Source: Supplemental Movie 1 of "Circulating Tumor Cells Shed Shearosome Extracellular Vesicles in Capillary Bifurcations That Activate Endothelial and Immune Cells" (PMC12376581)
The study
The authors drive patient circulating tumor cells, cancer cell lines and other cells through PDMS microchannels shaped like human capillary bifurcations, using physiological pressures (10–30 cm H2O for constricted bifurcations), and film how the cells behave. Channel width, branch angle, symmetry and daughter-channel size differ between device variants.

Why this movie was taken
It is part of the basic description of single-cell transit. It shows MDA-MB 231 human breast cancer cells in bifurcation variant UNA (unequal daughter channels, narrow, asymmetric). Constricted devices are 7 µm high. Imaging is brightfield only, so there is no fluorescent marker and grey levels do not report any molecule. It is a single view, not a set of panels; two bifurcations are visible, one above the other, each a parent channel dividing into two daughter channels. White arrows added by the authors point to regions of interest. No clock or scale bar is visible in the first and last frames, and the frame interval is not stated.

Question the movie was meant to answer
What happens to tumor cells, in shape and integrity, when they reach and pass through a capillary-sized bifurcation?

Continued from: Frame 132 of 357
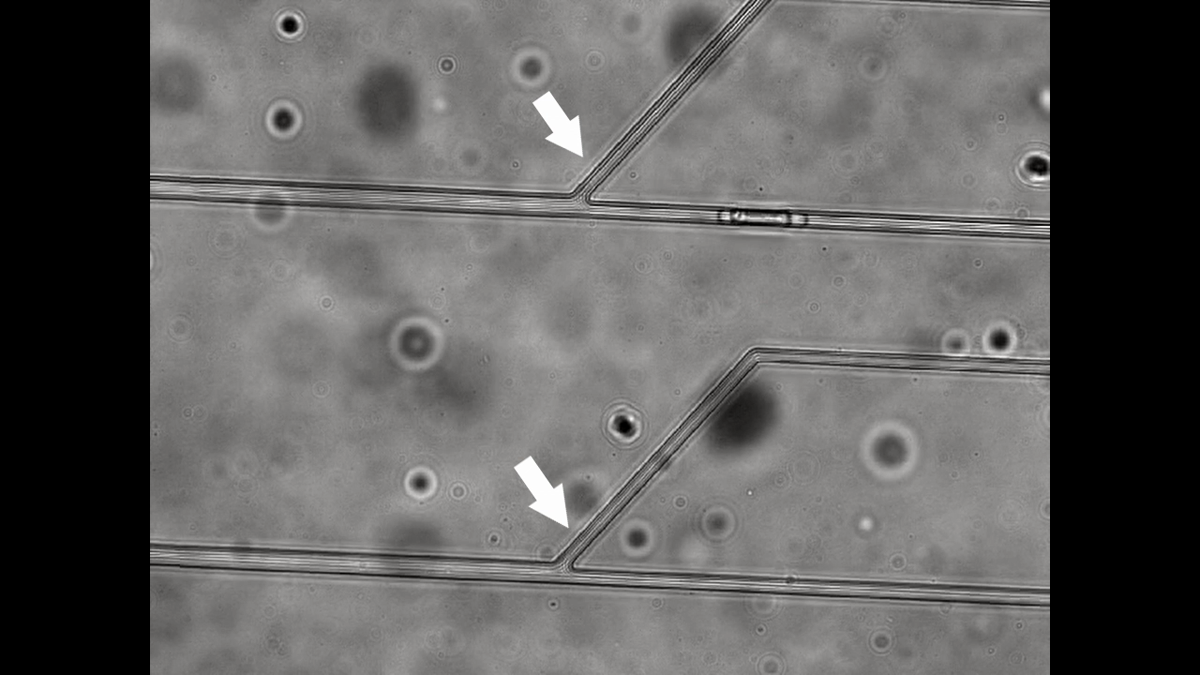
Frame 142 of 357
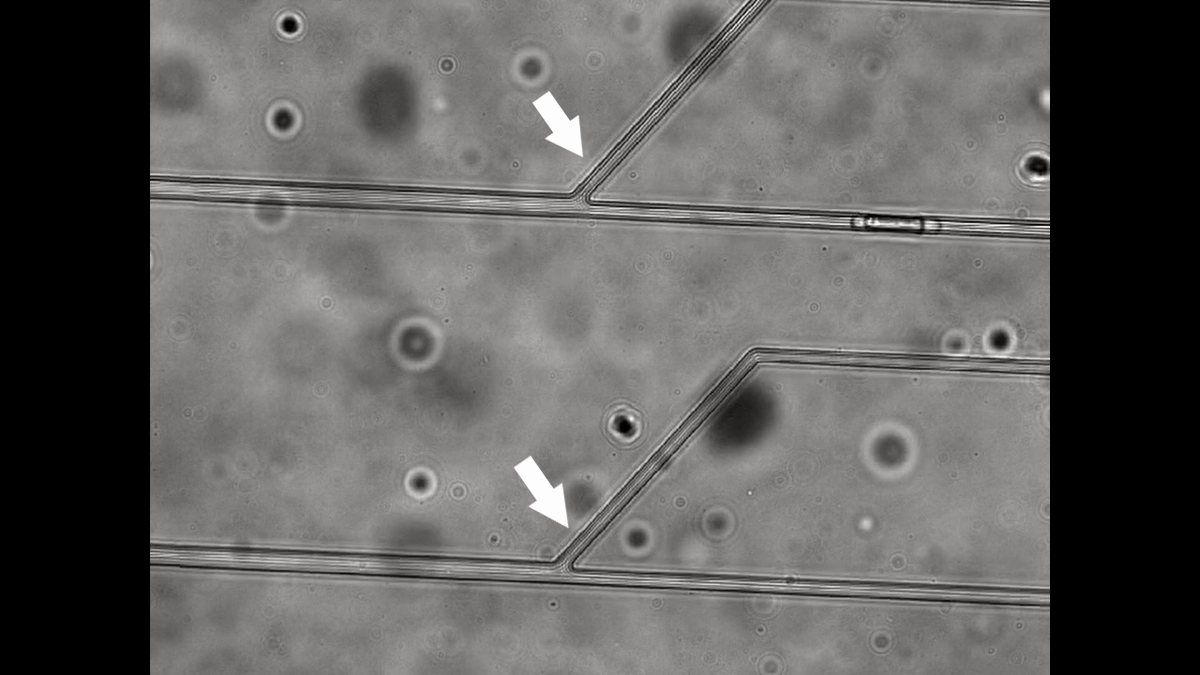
The second tumor cell is speeding up as it travels down the straight daughter, still in one piece. After steps of a little over half its length, it advances by about 0.7 and then 0.8 of a cell length, so the acceleration I could not see in the last note is now visible, though it is much milder than the first cell's. The images do not refresh at regular frame counts, so these steps do not give a true speed.

The cell's length, its granular middle and both clear caps stay nearly constant while it gains speed, so the gain does not need further elongation. Drag is probably falling as medium seeps between membrane and wall and thickens a lubricating film, while the pressure across the plug could also be rising. The first cell may have accelerated more because it fitted its channel more loosely or adhered less. The steady caps behave like passive cytoplasm-filled ends rather than cycling blebs. Both forks stay open and no fragment is visible.

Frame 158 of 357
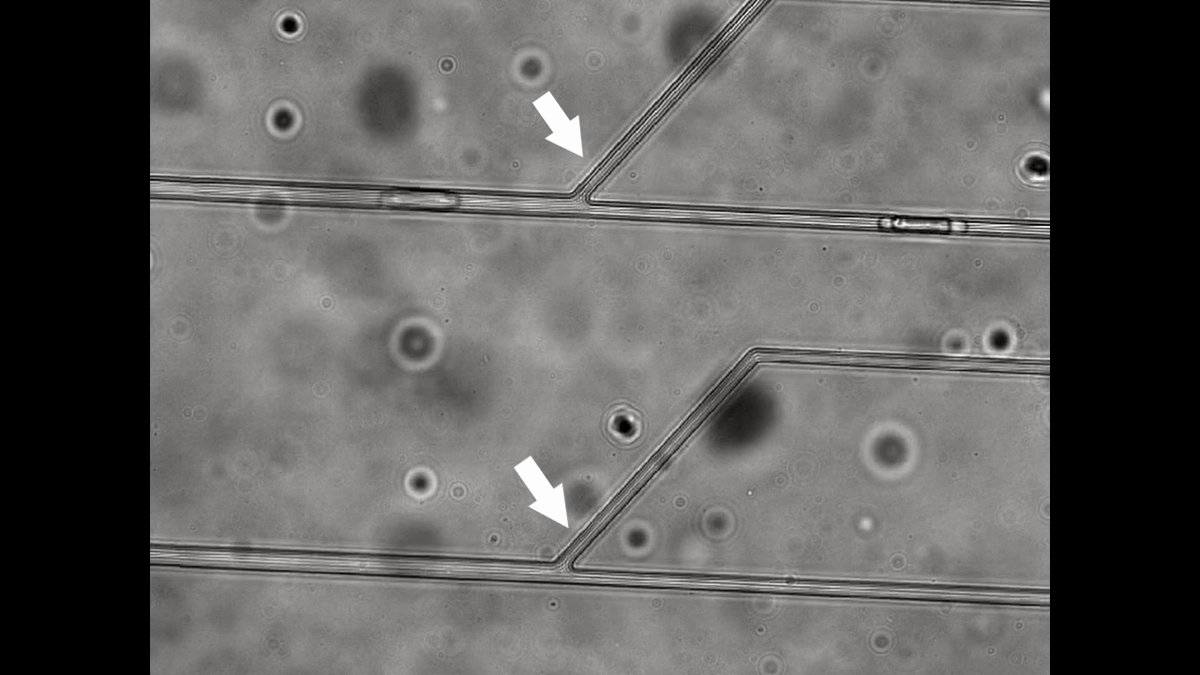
The second tumor cell has slowed abruptly in the straight daughter, just as a third cell plugs the parent channel behind it. After its last step of about 0.8 of a cell length, the second cell advances by only about 0.15 in each of two steps, with length, granular middle and clear caps unchanged. Its acceleration did not persist, so a thickening lubricating film cannot alone set its speed.

A likely cause is hydraulic coupling: a cell squeezing into the parent takes up part of the pressure drop, leaving less to drive the cell downstream. The first slow step comes before the third cell is visible, so the third cell may already have been plugging the channel upstream. Local wall friction or shorter sampling intervals remain possible.

The third cell appears already elongated, its front more than a cell length short of the upper fork. Its soft outline is probably motion blur, consistent with rapid transport. Both forks remain open, with no fragment visible.

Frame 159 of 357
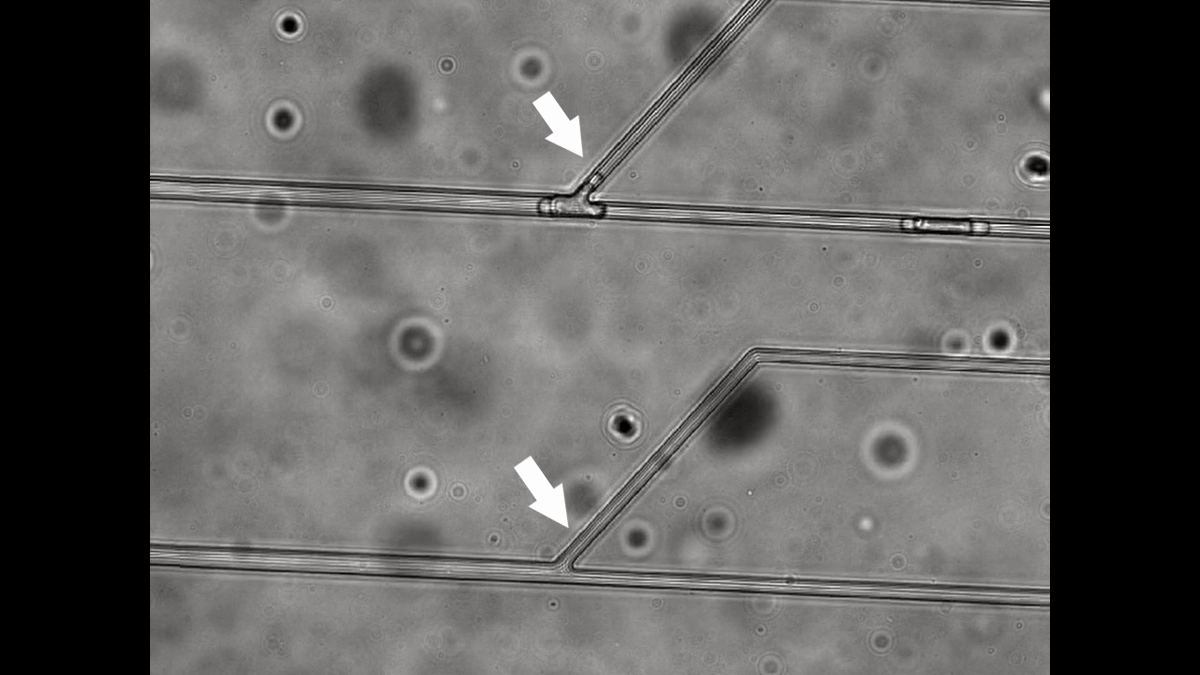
The third tumor cell has shot into the upper fork and split around the dividing wall, moving nearly two cell lengths in one frame interval. This repeats the fast, pressure-driven arrivals of the earlier cells. Its blunt granular body still fills the end of the parent. A narrow arm with a clear tip already reaches into the oblique daughter, farther than the short, blunt straight arm. The rear also carries a clear cap, and the outline is continuous, with no fragment.

The second cell advances only about a quarter of its length, unchanged in shape. It moves far less than the third, so the medium pushed ahead of the third cell probably escaped mainly through the oblique daughter, although some may have leaked past the second cell. By adding resistance to the straight daughter, the second cell may thus have favored the third's oblique arm. Arm length alone does not predict the route, since that arm may hold little volume. The lower fork remains open.

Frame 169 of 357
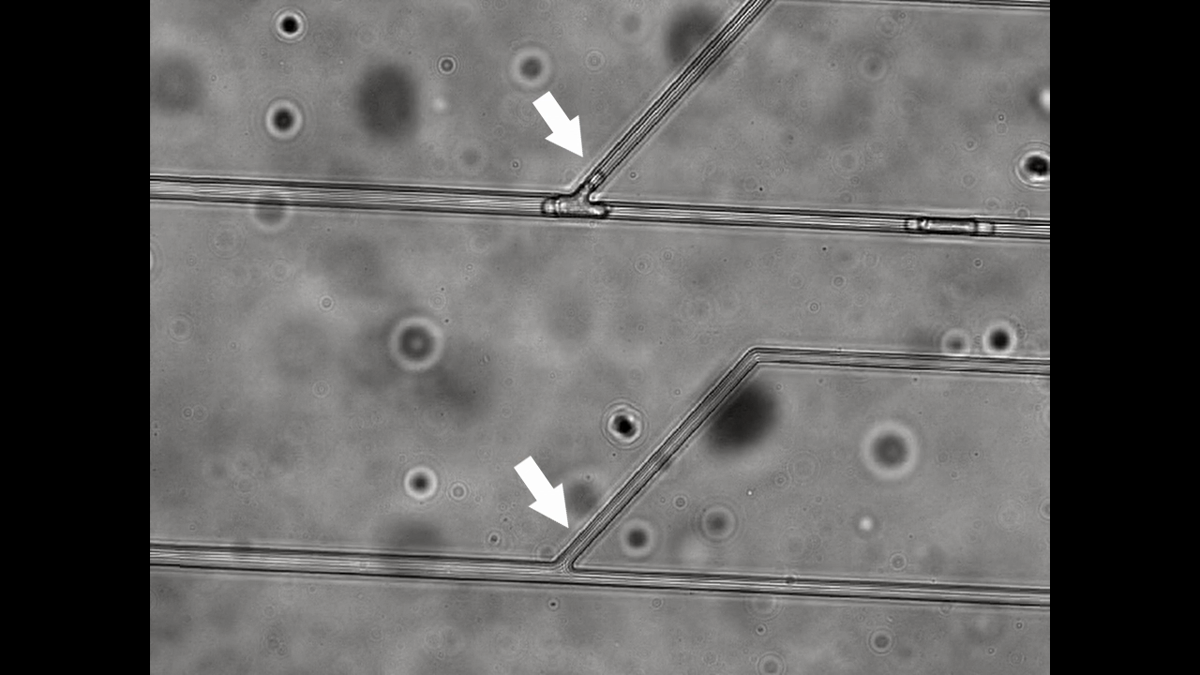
The third tumor cell has passed abruptly from fast entry to slow creep at the upper fork, as both earlier cells did, which supports a body that yields quickly and then resists. Its rear and straight tip shift forward together by only a small fraction of the cell's length. The oblique arm stays in place with its clear tip, neither clearly lengthening nor withdrawing. The cell therefore remains uncommitted, its outline unbroken.

The second cell, downstream in the straight daughter, has almost stopped too, advancing only about one-twentieth of its length with its shape unchanged. This strengthens the hydraulic coupling idea: the third cell now plugs the mouth and probably takes most of the pressure drop. Its straight tip and the second cell move by nearly the same small distance, as expected if incompressible medium trapped between them links their motion, although a single small step cannot prove this. The second cell may in turn slow the third cell's straight arm. The lower fork stays open.

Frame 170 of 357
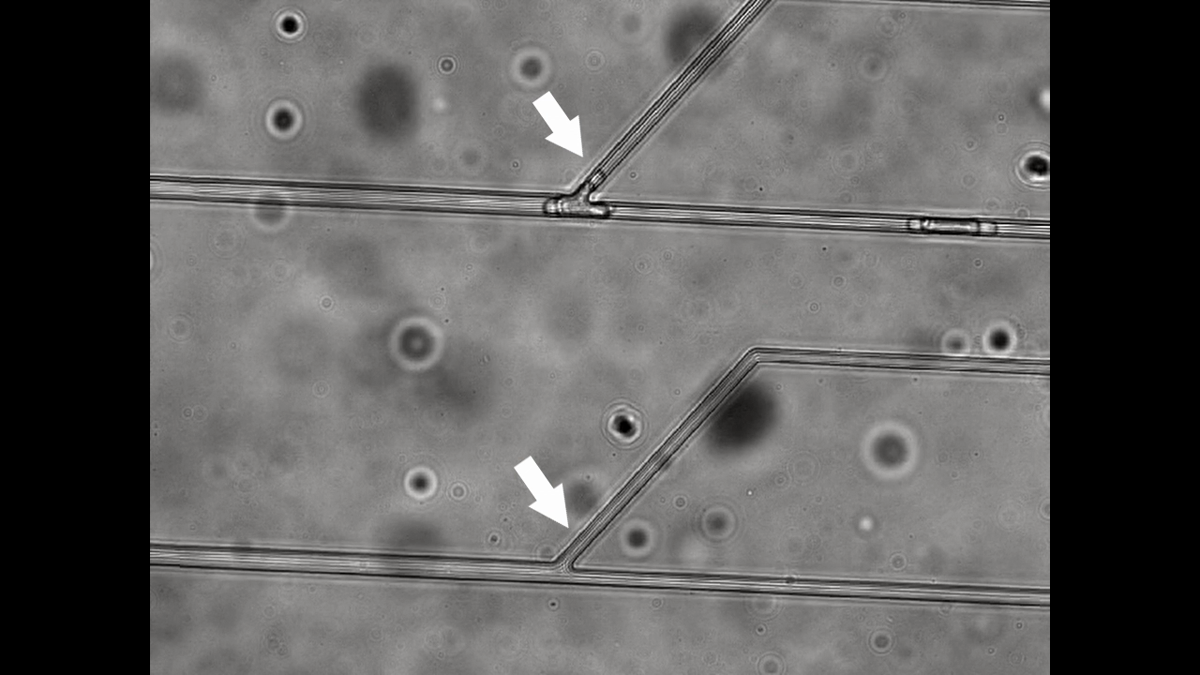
The third tumor cell is still creeping through the upper fork without choosing a route. Its rear and straight tip move forward together by a few percent of the cell's length. The oblique arm has not withdrawn, and its clear tip may have edged a little deeper, so the rear is probably still feeding both daughters. The cortex, and perhaps the nucleus, seems to be yielding slowly, with the outline unbroken and the rear cap intact.

The second cell, downstream in the straight daughter, again moves by nearly the same small distance with its shape unchanged. This is a second matched step, so it modestly strengthens the idea that trapped medium couples the two cells. A shared change in driving pressure could also produce it, and both displacements are close to the limit of what can be measured. The lower fork stays open, and no fragment is visible.

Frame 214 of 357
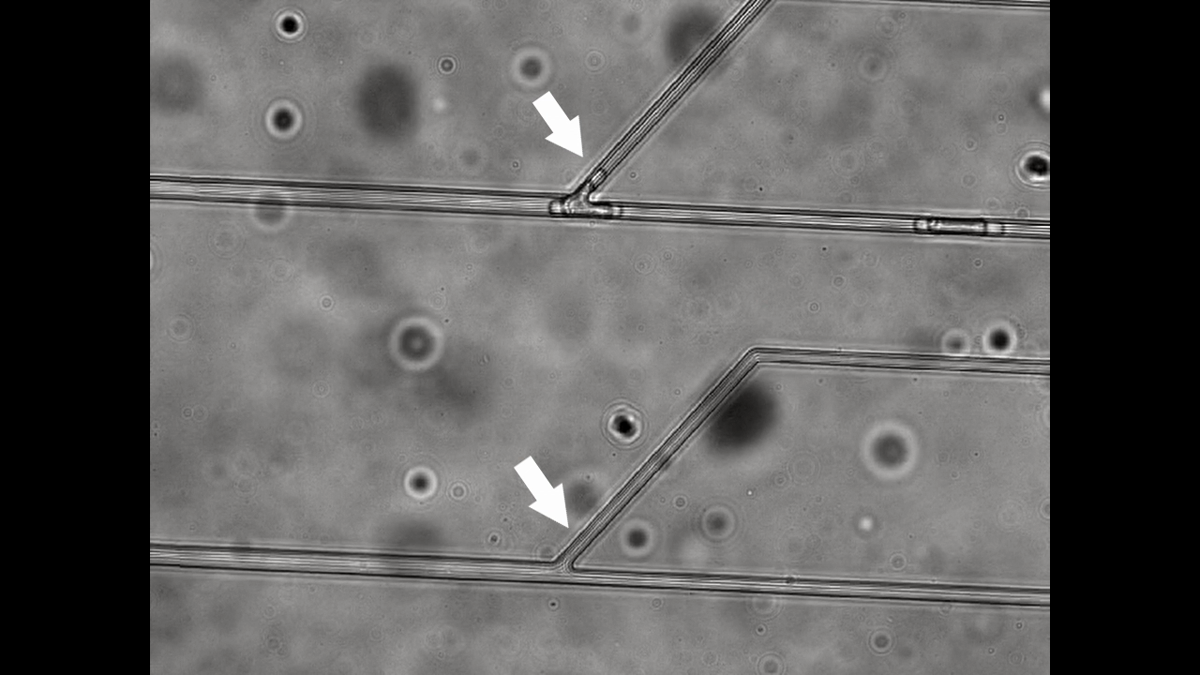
The third tumor cell keeps feeding its body into the straight daughter by slow, decelerating creep, while its oblique arm holds. The rear edges toward the dividing wall and the straight tip advances about twice as far, mostly early in the interval. The parent is wider than the daughter, so a small rear advance could supply this longer extension without volume from the oblique arm, whose tip stays essentially in place. A clearer cap now tips the straight arm, probably organelle-poor cytoplasm pressed ahead of the granular body, or a bleb. Slowing creep fits a cortex, and perhaps a nucleus, that resists more as it strains, with the arm around the wall acting as an anchor.

The second cell, unchanged in shape, moves forward by under a tenth of its length, somewhat less than the third cell's tip. Their slow advance together still fits hydraulic coupling, but the match is looser than I suggested; medium may leak past the second cell. The third cell remains unbroken, and the lower fork is open.

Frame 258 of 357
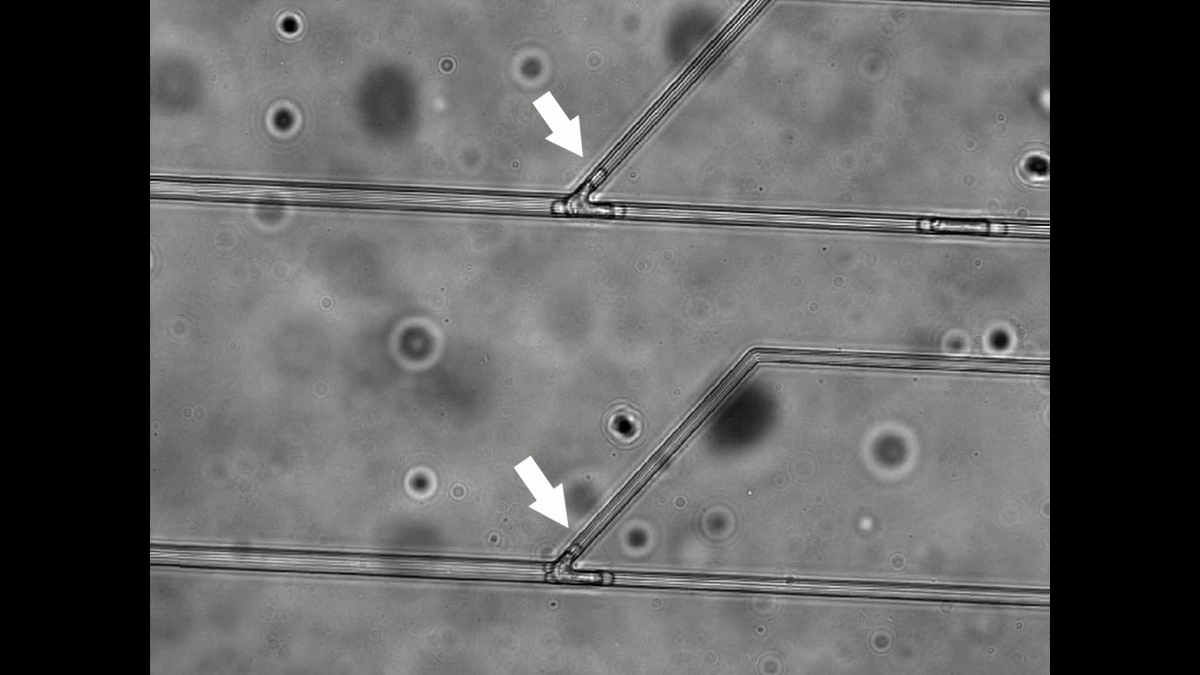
A fourth tumor cell has entered the lower fork and split around its dividing wall, repeating the sequence of rapid transport, fast deformation and near-stall. It appears first as a blurred, elongated plug in the parent, then in the next view already straddles the fork. Its straight arm is longer than its oblique arm from the start and then lengthens only slightly. The third cell's oblique arm instead led on arrival, with the second cell still downstream in its straight daughter. This contrast is consistent with downstream resistance biasing the initial split, although differences in cell size or nuclear position could also do it. The fourth cell's outline is unbroken, with clear caps on both arms.

The third cell has almost stalled, its rear and straight tip shifting by only a few percent of its length. Its oblique arm still holds, probably because cortical or nuclear resistance and the opposing pulls nearly balance the drive. The second cell moves by a similarly small amount, which fits coupling but is too little to test it.

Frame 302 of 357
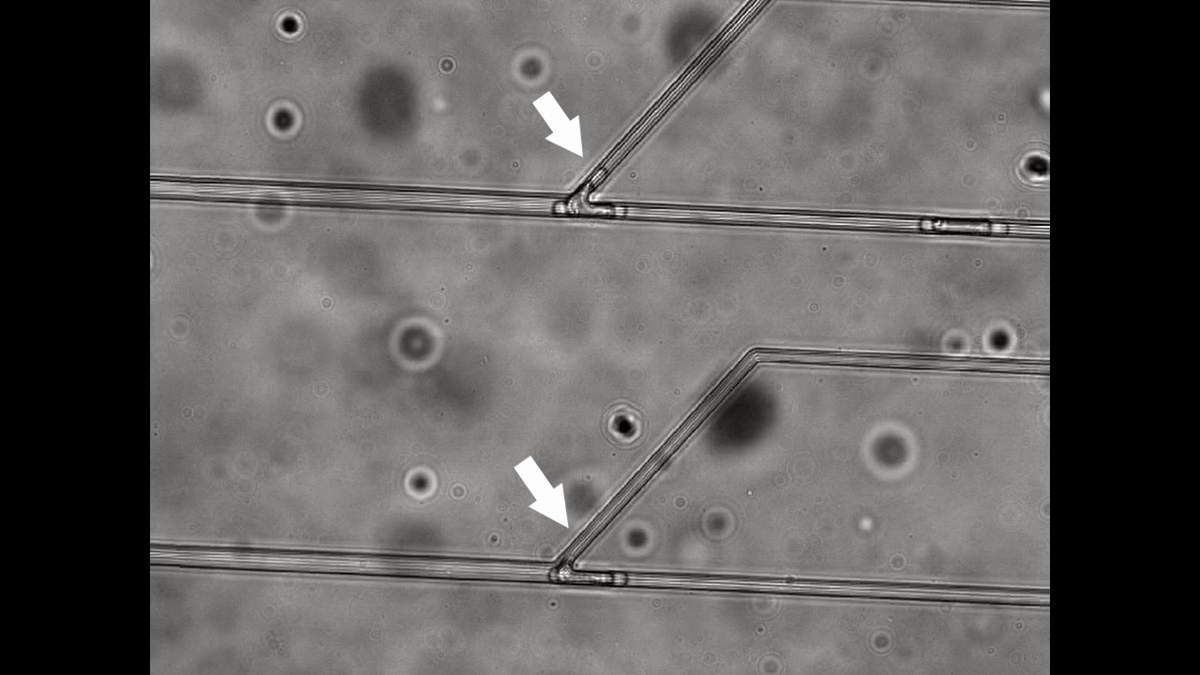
The fourth tumor cell tears off the clear tip of its oblique arm: a free piece is seen moving down the oblique daughter. For most of the interval the cell creeps into both daughters. The clear oblique tip then stretches suddenly beyond a narrow waist; one image later the arm is cut back to a stub, and a short streak lies farther along the same daughter, nearly two cell lengths from the fork. The streak is present for that one image only and is gone at the next.

The straight tip and rear hardly move as the piece leaves, and the cell's visible area drops by up to about a tenth, so this is loss of material rather than retraction. The piece is about a quarter of the later plug's length, though motion blur may stretch it. It is probably a membrane-bound parcel of clear cytoplasm, like the shear-derived large extracellular vesicles reported for these cells at bifurcations [PMC13197843]; brightfield cannot confirm its membrane or content. The granular body stays continuous, suggesting that it reseals. The stub then shortens while the straight arm creeps faster.

The third cell remains nearly stalled with its oblique arm held, and the second again moves only slightly. The third has straddled far longer than the other three needed to give up an arm, and it alone has a cell ahead in its straight daughter, which strengthens the idea that downstream resistance prolongs the deadlock; one larger or stiffer cell could also explain it.

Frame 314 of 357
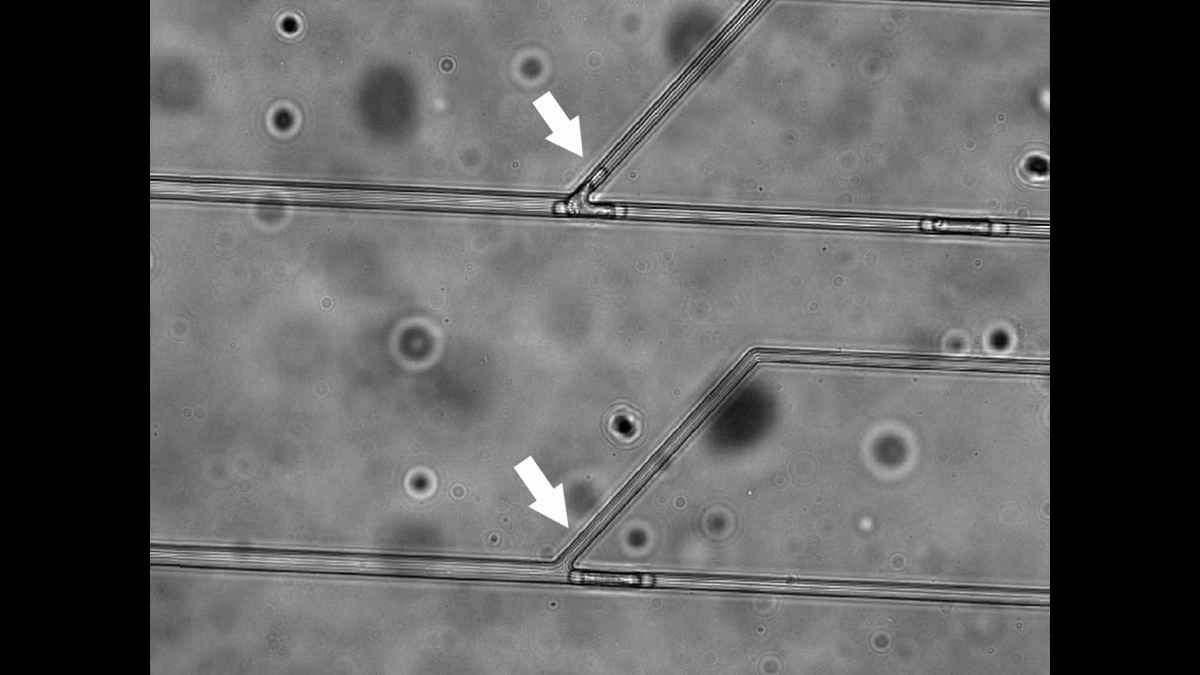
The fourth tumor cell, already without its shed oblique tip, has committed to the straight daughter and pulled free of the dividing wall as one plug. Its oblique stub persists while the straight tip creeps, then vanishes within one short step. In the same step both ends move forward by roughly a quarter of the cell's length, leaving the rear at the daughter's mouth. This repeats the release of the first two cells and supports the stub as the anchor. The cell ends slightly longer, as expected when volume from the stub and wider parent is squeezed into the narrower daughter. A rounded clear cap now stands out at its rear, probably redistributed cytoplasm, though a bleb remains possible. No further piece is visible in the reopened oblique daughter, so the stub itself was probably drawn back into the body.

The cell then looks stationary, but the later frames repeat the same exposure, so no pause can be inferred.

The third cell still straddles the upper fork with its oblique arm held, and the second cell does not visibly move. Their deadlock therefore outlasts the fourth cell's entire straddle.

